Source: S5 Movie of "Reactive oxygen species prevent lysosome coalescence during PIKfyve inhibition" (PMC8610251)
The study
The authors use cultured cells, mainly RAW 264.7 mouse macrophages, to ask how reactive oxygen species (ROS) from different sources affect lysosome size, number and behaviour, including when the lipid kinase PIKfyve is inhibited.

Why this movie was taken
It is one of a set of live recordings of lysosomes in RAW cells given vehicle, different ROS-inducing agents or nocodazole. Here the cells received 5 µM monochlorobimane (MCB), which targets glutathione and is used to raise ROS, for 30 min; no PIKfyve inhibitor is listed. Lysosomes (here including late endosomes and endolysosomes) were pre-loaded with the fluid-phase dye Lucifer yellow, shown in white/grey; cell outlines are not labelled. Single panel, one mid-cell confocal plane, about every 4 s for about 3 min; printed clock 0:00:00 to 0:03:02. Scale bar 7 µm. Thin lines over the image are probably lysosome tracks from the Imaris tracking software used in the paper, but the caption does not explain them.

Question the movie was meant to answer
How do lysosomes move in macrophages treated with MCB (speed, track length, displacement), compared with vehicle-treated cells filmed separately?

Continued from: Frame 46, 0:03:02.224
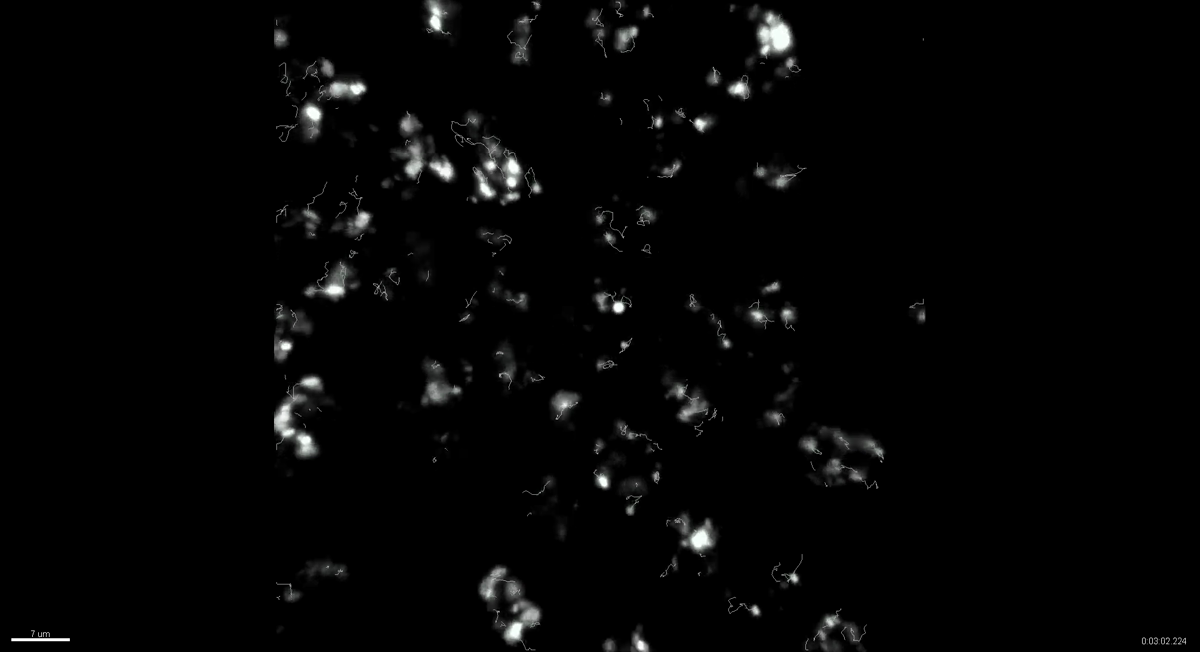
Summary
RAW macrophages store endocytosed Lucifer yellow in lysosomes and related late endocytic compartments. From other work, kinesins and dynein move these along microtubules, while tethering and crowding restrain them. The dye reports cargo, not ROS.

After 30 min of MCB, the lysosomes kept moving throughout the recording. Most made short moves, about 0.5 µm net per 20–25 s, probably because motor runs were offset by pauses and reversals; a few ran 2–3 µm at 0.1–0.14 µm/s (0:00–0:24, 0:49–1:13). Some groups also travelled together: in one macrophage by about 4 µm over 3 min, and in the largest cluster by about 3 µm.

Lysosomes brightened or faded within seconds, singly and in groups. Columns or chains emerged by 1:13, 1:53 and 2:14, most likely carried into the focal plane, and total in-plane signal rose by about a third. One very bright lysosome faded by 1:05 and was bright again nearby by 1:33. Clusters tightened and separated without a resolved fusion or fission, and no progressive vacuolation appeared.

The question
Partly. The movie shows that lysosomes in MCB-treated macrophages remain motile, with mainly short, winding movement; the overlaid lines match the organelles' paths and extend a few micrometres at most.

The same tracking applied to the companion movies gave no sign of slowing. Mean frame-to-frame speed was about 0.040 µm/s here, 0.031–0.033 in two vehicle movies and 0.024 with nocodazole. Median squared displacement over 65 s was about 1.1 µm² here and 0.4 µm² in both vehicle movies. Much of this excess was shared by neighbouring lysosomes: measured relative to neighbours, the values were 0.46 and 0.26–0.29 µm². The CDNB movie showed a similar excess that almost vanished relative to neighbours.

These are one or two movies per condition, so an MCB effect cannot be tested or tied to ROS, which was not measured. Sampling every 4 s misses brief runs, crowding can swap identities, focal-plane exits shorten tracks, and cell movement lengthens displacement.

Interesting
1. Whole groups move together or enter and leave focus together, sometimes with opposite changes in other cells. Cell-body or cytoplasmic movement probably carries them, adding displacement unrelated to lysosome motors. Confident of the shared motion, moderately sure of the cause; tilt or drift remains possible. Fast volumetric imaging with membrane and nuclear markers, with and without actin inhibition, would test this.

2. Lysosomes move much less relative to their neighbours than in absolute terms. Membrane contacts, actin or crowding could confine them. The same holds in vehicle cells, though less strongly, so it is probably normal for RAW cells. Imaging microtubules, actin and ER alongside lysosomes, plus neighbour-corrected displacement in replicate vehicle, MCB and nocodazole movies, would separate tethering, carriage and directed transport.

3. A very bright lysosome fades over about 16 s and regains its brightness within about 25 s, close to its old site (0:49–1:33). If it is the same organelle, it left the focal plane rather than emptying its dye, so fading alone should not be read as exocytosis here; fairly confident. TIRF imaging of dye release with surface LAMP1 staining, including calcium-chelated controls, would reveal true secretion.

